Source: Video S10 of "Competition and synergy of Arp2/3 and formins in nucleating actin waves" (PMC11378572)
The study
The authors use TIRF microscopy, which images the cell surface next to the coverslip, to film waves of actin regulators in RBL-2H3 rat mast cells, and use mutants and drugs to test how the Arp2/3 complex, formins and the GTPase Cdc42 affect one another.

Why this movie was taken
It is an acute drug test. One cell co-expresses mCherry-Arp3 (left), a marker of the Arp2/3 complex, and Cdc42 BD-GFP (right), a biosensor for endogenous active Cdc42. The Arp2/3 inhibitor CK-666 (50 µM) is added during the recording; a label under the clock shows when it is present. Images are inverted greyscale, so darker means more signal. The strip under each panel is a kymograph, apparently taken along the white dashed line; blue triangles appear to mark the current time. Frames are 3 s apart, for about 10 min (clock apparently min:s), played at 60× real time. Scale bar 10 µm.

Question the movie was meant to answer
What happens to Arp3 and to active Cdc42 at the cell surface, in level, pattern and timing, when Arp2/3 is inhibited?

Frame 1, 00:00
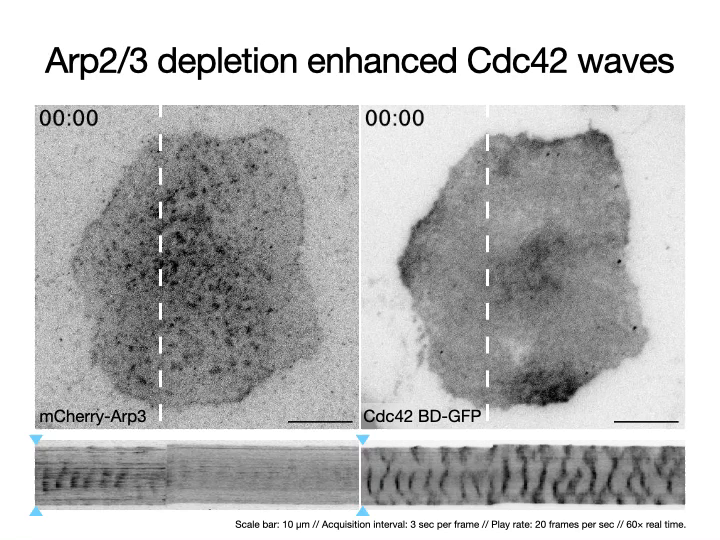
The cortex of this mast cell is an excitable system: Cdc42 activates itself in local bursts that spread along the membrane, recruits actin nucleators, and is then shut off before the next round. In other work, active Cdc42 acts through N-WASP to switch on Arp2/3, which builds branched actin, and also engages formins, which build linear filaments. Actin can feed back on the GTPase, often negatively. CK-666 holds Arp2/3 in its inactive conformation, so adding it tests whether branched actin drives, limits or merely follows the Cdc42 waves.

No drug label is present yet, so this is the baseline. Active Cdc42 is patterned rather than uniform: the biosensor is concentrated in a broad patch at one margin, a diffuse central patch and bands along other edges, with paler membrane between, probably at different phases of the cycle. Arp3 instead sits in many small puncta, densest under the cell centre, plus a faint rim; some puncta are probably endocytic sites or other stable actin structures. One frame cannot show propagation, but the early kymographs show repeated bands about half a minute apart in both channels, with Arp3's confined mostly to the central region over persistent streaks from lasting puncta. The cell is therefore already oscillating before inhibition.

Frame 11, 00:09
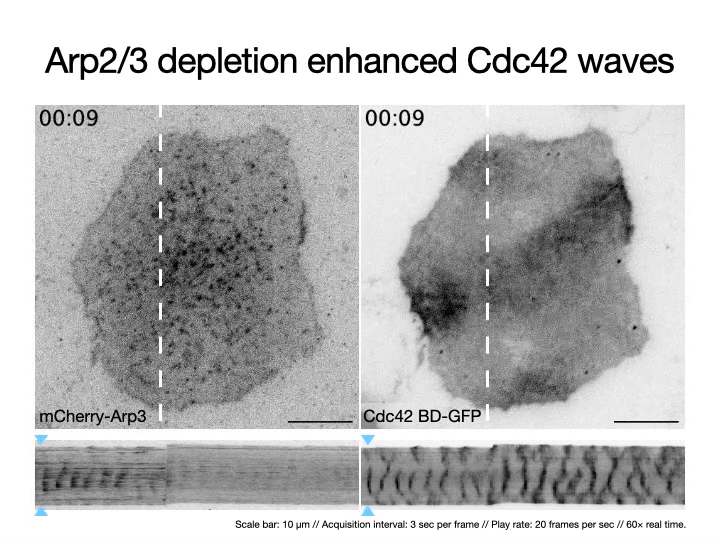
Active Cdc42 is travelling as waves under an almost unmoving cell outline. The central patch becomes an oblique band reaching one side margin within 3 s, strengthens by 6 s, then is strongest near that margin at 9 s as its central part weakens. At the opposite margin, activity shifts along the edge and inward by several micrometres, building into a dense patch, while the patch at the base fades. This supports the earlier guess that these regions were at different phases. Roughly 1 µm/s is easier to explain by neighbouring membrane switching Cdc42 on in turn, with inactivation behind, than by migration of the same molecules.

Arp3 remains punctate, but its densest zone shifts toward where active Cdc42 lay at the start, and the rim strengthens where the band meets the margin. That fits Arp2/3 being recruited seconds after Cdc42, though the strong new Cdc42 patch has no obvious Arp3 counterpart yet. CK-666 is still absent, so this is normal baseline dynamics.

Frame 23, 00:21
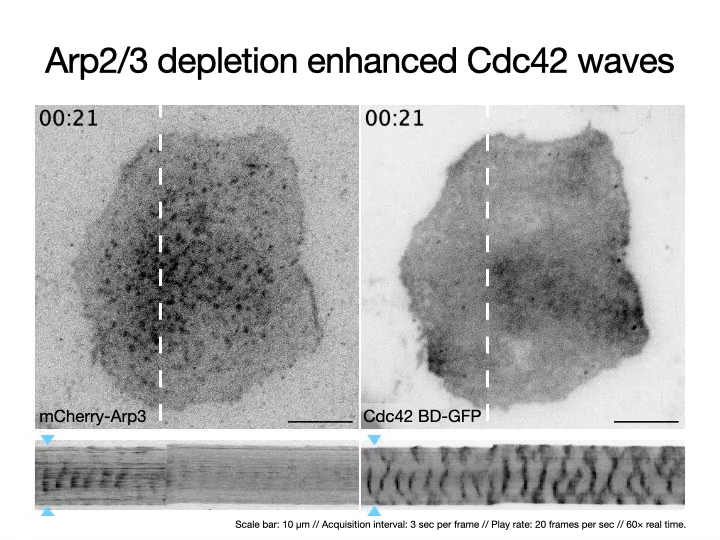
The strong Cdc42 wave that began at one side margin now sweeps inward and dies out behind itself, with Arp2/3 following. Active Cdc42 peaks just inside that margin at 12 s, clears from the edge by 15 s and fades by 18 s, leaving a weaker central patch at 21 s. Its speed is still about 1 µm/s.

The Arp3 counterpart missing from the last note now appears: puncta in the same region become denser at 15-18 s and stay prominent at 21 s, after Cdc42 there has fallen. The lag is thus roughly 3-6 s. At the opposite margin, Cdc42 activity moves along the edge toward the base, and a thin Arp3 rim appears there by 21 s.

This order fits Cdc42 recruiting Arp2/3, probably through N-WASP, and leaves room for branched actin to help switch Cdc42 off. Timing alone cannot prove that feedback; CK-666, still absent, is the test.

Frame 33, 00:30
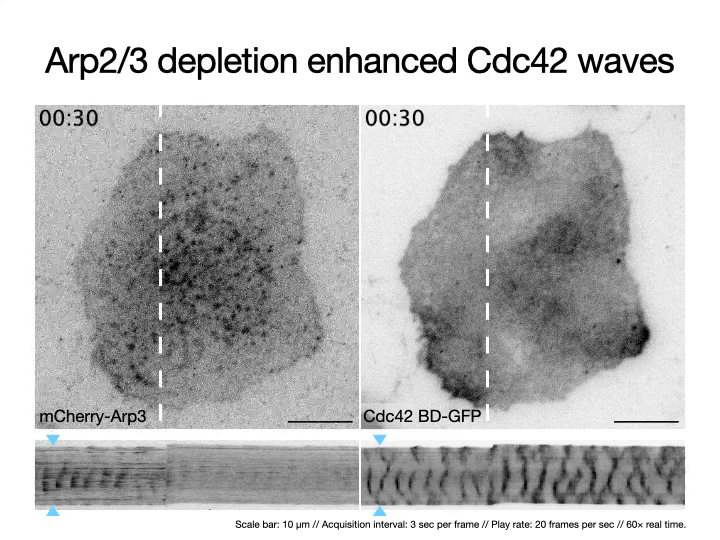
Active Cdc42 is starting the next round in several places at once, while Arp2/3 follows the previous one. The weak central activity becomes a crescent with a strong focus by 27 s, away from the base, which is already fading at 30 s. A burst at the corner between the first wave's margin and the base intensifies at 24 s, then runs along the base edge. Activity at the opposite margin condenses into its basal corner, and a new patch ignites at the edge farthest from the base by 27 s. These separate ignitions probably reflect local recovery from inactivation rather than a single pacemaker.

Arp3's densest zone moves from the first wave's side into the cell centre, where Cdc42 was active at 21 s. Arp3 puncta and faint arcs also appear near the basal burst by 27-30 s. The newest Cdc42 foci still lack a clear Arp3 match, supporting the several-second lag. This remains baseline, without CK-666.

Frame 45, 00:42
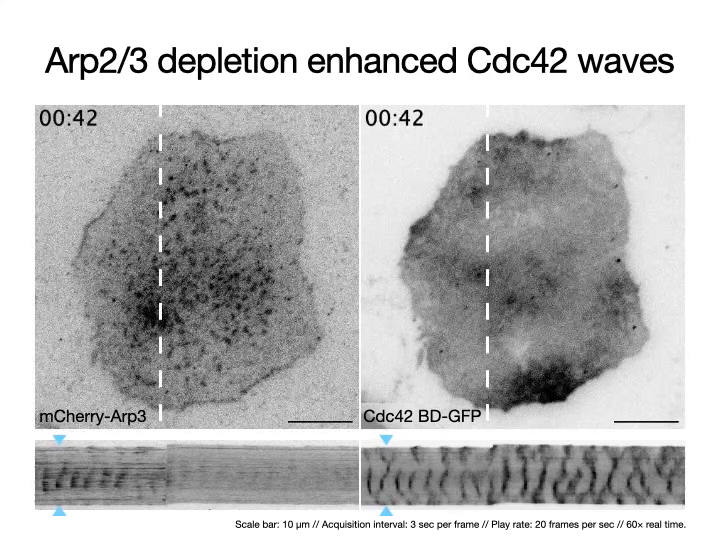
Arp2/3 now answers one Cdc42 burst almost one for one, giving the clearest view yet of the lag. After the basal-corner burst dies by 33 s, Cdc42 ignites at a separate interior focus near the first wave's side. The focus peaks at 36 s, shifts a few micrometres toward the cell centre by 39 s and is nearly gone at 42 s. Arp3 puncta gather there at 39 s and form their densest cluster at 42 s, as Cdc42 collapses. Such a short pulse needs rapid inactivation. Arp2/3 arrives in time to contribute, but GAPs or delayed inhibitors recruited in parallel would fit too.

The cell's edges respond similarly: Cdc42 spreads along the first wave's margin at 36-39 s, and an Arp3 rim sharpens there by 42 s. Arp3 puncta also strengthen beneath the fading patch farthest from the base. At the base, however, Cdc42 condenses into the strongest patch with only a thin Arp3 rim so far, so coupling probably varies locally. CK-666 remains absent.

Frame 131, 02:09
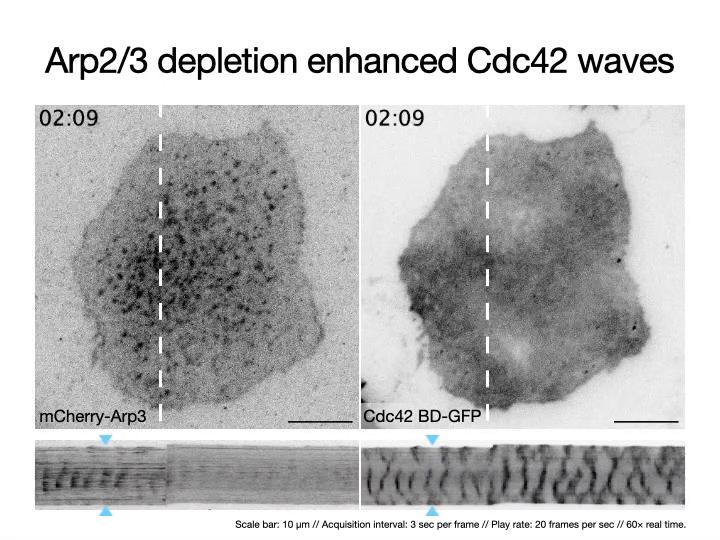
The cortex is still in a steady oscillating state without CK-666, and its interior and edges keep different rhythms. The interior focus near the first wave's side fires at 01:06, in a burst as strong as any so far, then at 01:30 and 02:03; counting from 00:12 it returns about every 28 s, as in the kymograph. Along the margins the dominant rhythm is nearer one minute: the first wave's basal corner fires at 00:24 and 01:15, the opposite one at 00:54 and 01:45, and mid-base is strong at 00:42 and again around 01:48-02:06. Edge membrane probably recovers more slowly, or lets every other round pass.

The route is not fixed either. After 01:30, activity appears in turn at the cell centre, the opposite half and, by 01:48, the base; after 02:03, it spreads to the nearby margin by 02:09. Another wave follows the cell edge from the side farthest from the base at roughly 1 µm/s.

Arp3 puncta again become densest around the interior focus after both firings, at about 01:33-01:39 and 02:09, so the seconds-long lag is reproducible. Whether Arp2/3 limits Cdc42 remains untested.

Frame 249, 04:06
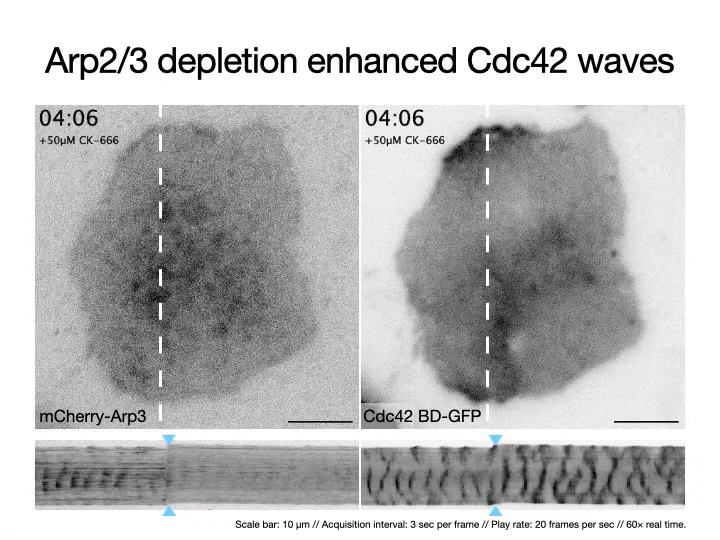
The cell keeps its normal rhythm up to 04:00 and meets CK-666 at 04:03, when the label first appears. In the last baseline round, active Cdc42 fires at the first wave's margin (03:24-03:30), then near the cell centre, along the basal edge (03:45) and at the basal corner (03:51). By 04:00 it is strong again at the interior focus, the base and the far edge. Arp3 still gathers about 6 s behind Cdc42, almost as strongly as in the first two minutes, so coupling is intact when the drug arrives.

The burst under way at addition continues and then ends normally: at 04:03 a strong band joins the interior focus to the base, and by 04:06 it is fading while the far-edge patch stays strong. Three seconds may be too short for CK-666 to enter and act, so this says little yet about whether Arp2/3 sustains a burst.

Arp3's crisp puncta, present at 04:00, blur out completely at 04:03 while Cdc42, imaged separately, is still sharp. By 04:06 both channels are only soft, and the cell has been displaced by more than 1 µm. The abrupt Arp3 change is therefore first a loss of focus during addition. A broad central Arp3 enrichment remains at 04:06; whether it disperses must be judged once focus recovers.

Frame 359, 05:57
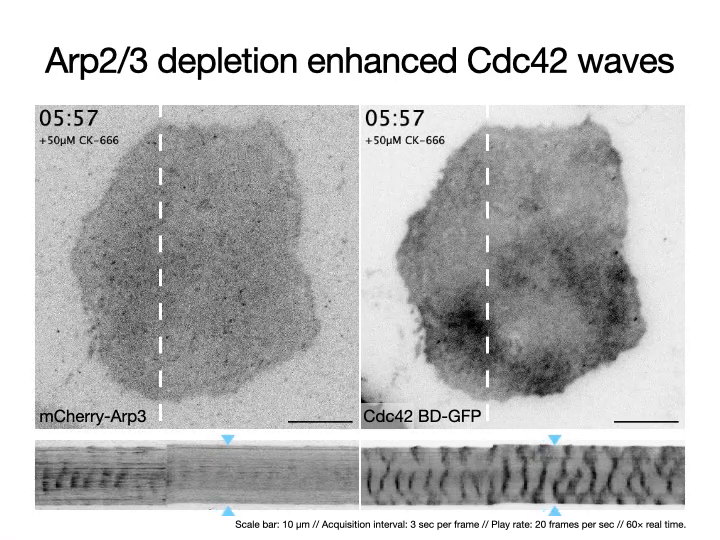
With CK-666 on for nearly two minutes, the cortex drives larger Cdc42 surges, while the Arp2/3 response shrinks to a remnant. Arp3's remaining central enrichment disperses by about 04:18. It does not return when focus recovers, and only sparse puncta remain. Arp3 still rises 3-6 s behind Cdc42, but by about a quarter of the baseline amount for a given Cdc42 change, a haze rather than a cluster. Inhibition is thus strong but incomplete, as reported with the same dose in RBL cells [PMC10985548], where Arp3 waves weakened while N-WASP and actin waves persisted.

Active Cdc42 now fires almost cell-wide. At 04:24, about 05:00 and 05:36, roughly two-thirds of the membrane is raised at once, against a quarter on average and at most about 40% before the drug; between surges most of the cell falls quiet. The surges are about 36 s apart. Distant regions also rise and fall together more than before, until the 05:36 activity breaks into separate patches and an interior focus fires at 05:57.

The quiet level between bursts has hardly changed while the peaks have risen, so a focal shift that simply brightened the biosensor is an unlikely explanation. Branched actin therefore probably restrains how much membrane joins a burst. Waves still clear, so another off-switch, such as GAPs, must act.

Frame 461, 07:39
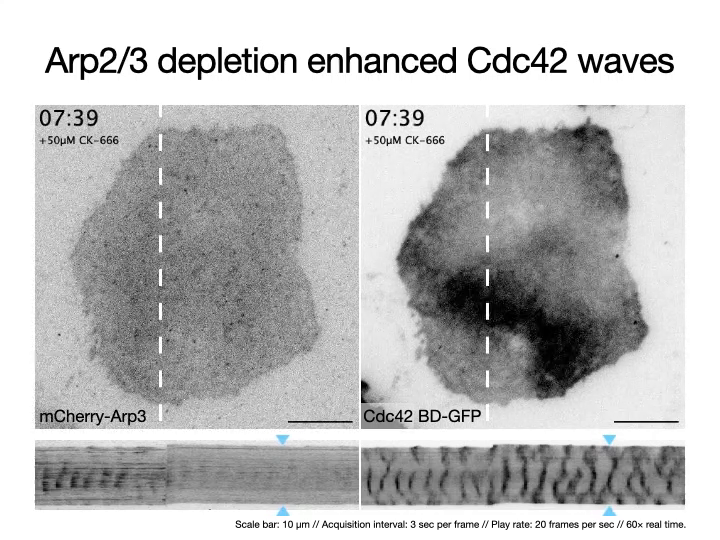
More than three minutes into CK-666, the Cdc42 surges loosen from nearly cell-wide firing back into large travelling patches. A broad surge at 06:15 still raises over half of the membrane, but later ones involve nearer half, and distant regions no longer rise and fall together. A strong burst at one side margin follows at 06:30. Another in a basal corner at 06:54 moves along the base (07:00), turns inward (07:06) and reaches the opposite half by 07:12. Much of the cell quiets by 07:33, with only weak foci inside and at the margins.

By 07:36 two of these foci have grown, and by 07:39 they join into a continuous band about 25 µm long, the most sharply contrasted Cdc42 pattern so far though not the broadest. A single front could not cover that in 6 s; separate regions that fire nearly in phase have merged.

Arp3 is not completely silent. After the strong 07:06-07:12 activity, a faint, diffuse rise appears along the same strip by 07:12-07:15, about a quarter of the baseline response for the same Cdc42 change. Losing most branched actin probably weakens local inhibition, although freed activators or formin-built filaments could contribute. Clearance still works, so another off-switch persists.

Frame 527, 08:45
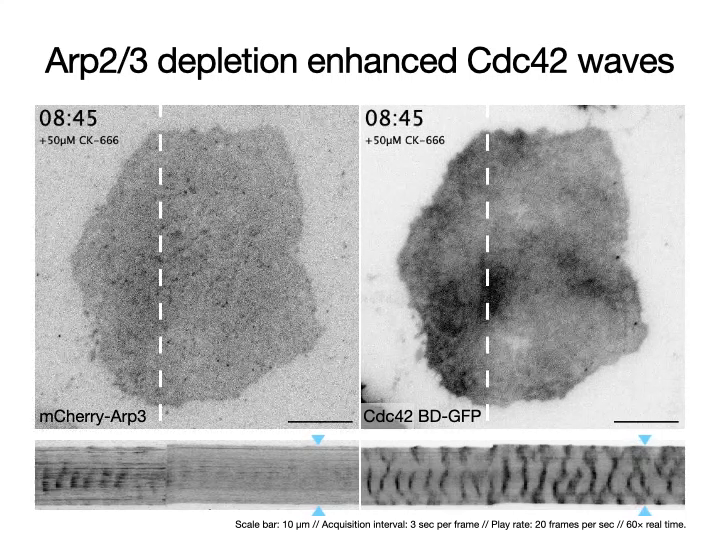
With Arp2/3 strongly inhibited, the cell keeps a wave train more than four minutes into CK-666, but its timing has been reset. Active Cdc42 fires at the interior focus near the first wave's side at about 08:18 and again by 08:45, at mid-base at 08:00 and 08:30, and around the opposite basal corner at 07:39 and 08:09. Membrane at the edges, which before the drug had a dominant rhythm of nearly a minute, now returns after about 40 s, while the interior has lengthened slightly from about half a minute. The two zones have therefore converged toward a common rhythm.

From the interior focus, the wave runs to the side margin by 08:24 and farther from the base by 08:30, clearing behind itself. Fronts since addition move at about 1.2 µm/s, against about 1.6 µm/s before. Full Arp2/3 activity is thus probably dispensable for spread and shut-off, although it may help set the speed. The long band of 07:39 has given way to smaller, separate patches, so recruitment of such large areas is intermittent.

Arp3 looks like scattered puncta, and its kymograph is nearly flat, yet a weak local rise follows the band at 07:42-07:48. Coupling persists in miniature.

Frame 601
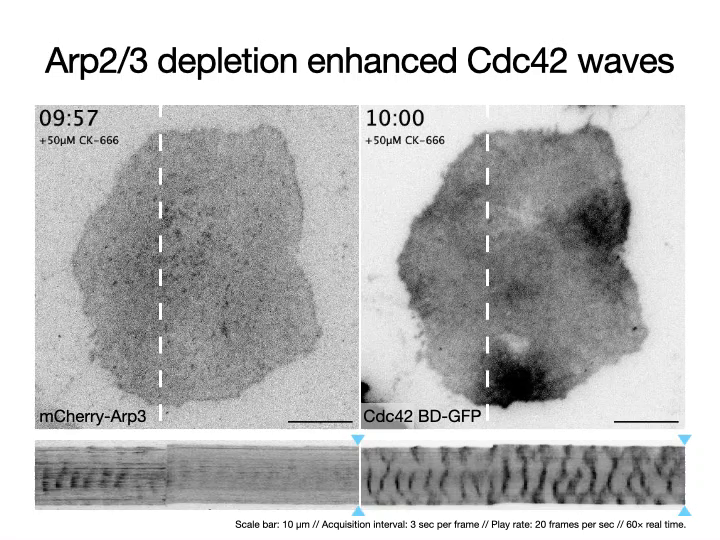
At almost six minutes in CK-666, the cortex still fires and clears strong Cdc42 waves, with a faint Arp2/3 echo. The main event of the last minute is a broad surge at 09:33, when about half of the membrane is raised and the interior focus near the first wave's side is strongest. From it, active Cdc42 occupies the opposite basal corner at 09:36-09:42, follows the basal edge at about 1 µm/s and builds at mid-base by 10:00. On the first wave's side it moves up the margin from 09:36, gathers at the tip by 09:54 and fades within 6 s, while another patch strengthens near the upper part of the opposite margin by 10:00.

Mid-base was strong at 09:12-09:15 and quiet from 09:21 to 09:42, so this return took about 45 s. The interior focus took about 50 s from 08:42. Both gaps are longer than most earlier ones under the drug, but one cycle cannot show a trend.

Arp3 still follows: after the 09:33 burst, a weak group builds at the same focus by 09:39. The response remains about a quarter of baseline. Branched actin probably restrains Cdc42, and a small residual supply suffices, or is not needed, for propagation and shut-off. Without washout or a control compound here, off-target effects cannot be excluded.

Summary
The cortex of this mast cell is excitable: Cdc42 switches on locally, activates neighbouring membrane at 1-2 µm/s, and is switched off behind the front. From 00:00 to 04:00, Arp3 gathered in the same regions 3-6 s later, at edges as well as under the centre (clearest at 00:36-00:42), as expected if Cdc42 recruits Arp2/3. The interior fired about every 30 s, the edges with a dominant rhythm nearer one minute. CK-666 appears at 04:03, with a brief loss of focus. Arp3's puncta thinned and its response to Cdc42 fell to about a quarter, but the lag stayed. Cdc42 surged almost cell-wide at 04:24, 05:00 and 05:36, about 36 s apart, then returned to large, strong travelling patches until 10:00.

After the drug, the edges speed up to roughly 40 s and the interior slows slightly to 35-40 s, so the two converge; fronts slow from about 1.6 to 1.2 µm/s. Branched actin therefore probably limits how strongly and how widely Cdc42 fires, and helps hold back edge membrane, while another mechanism ends each burst. In frog and starfish cells a Rho GAP chases Rho waves in an F-actin-dependent way [PMC9206115]; actin left by formins could serve similarly here, though the movie does not test it.

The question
Arp3 loses most of its punctate enrichment and about three quarters of its response, without falling silent, while active Cdc42 keeps oscillating with stronger, often broader bursts. The evidence is 00:36-00:42 and 02:09 against 04:24, 05:36, 07:39 and 09:33. Cdc42's quiet level is unchanged while its peaks rise, which argues against a simple focus artefact, and an untreated cell in a companion movie keeps constant Cdc42 wave amplitude for five minutes. Incomplete inhibition fits a second companion movie, where 50 µM CK-666 about halves Arp3 waves and 150 µM reduces them further, and published RBL cells, where the same dose weakens Arp3 waves but spares N-WASP and actin waves [PMC10985548]. Full uncoupling is therefore not shown. Cause is also partly open: there is no washout, vehicle addition or second inhibitor, the biosensor is not a direct measure of GTPase activity, and this is acute inhibition, although the on-screen title says "depletion".

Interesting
1. Arp3 bands in the dashed-line kymograph weaken from about 02:40, before CK-666. Across the whole cell, Arp3 pulses lose only about a tenth of their size by 04:00 and still follow Cdc42, so the waves mostly wandered off the line; bleaching is at most a small part. I am fairly sure. The one-line kymograph exaggerates the suddenness of the drug effect. A vehicle-treated cell filmed equally long would confirm it.

2. Two interior patches, one near the base and one toward the far edge, stay pale for active Cdc42 and hardly pulse before the drug. Afterwards waves enter them, as at the basal patch around 05:06 and 07:06, although both remain paler at rest. Branched actin may have kept waves out, or the membrane there may sit farther from the glass and have shifted at addition. I am fairly sure of the change, unsure of its cause. A membrane marker with interference reflection imaging would separate these.

3. The edge farthest from the base becomes scalloped, but this begins by 04:00, before the label, as a Cdc42 wave runs along it; similar scallops recur at 07:39. Local protrusion by each passing wave is a plausible cause, and no drug is needed to explain it. Confidence is low. Testing needs a filament marker and edge tracking in several cells with and without CK-666.

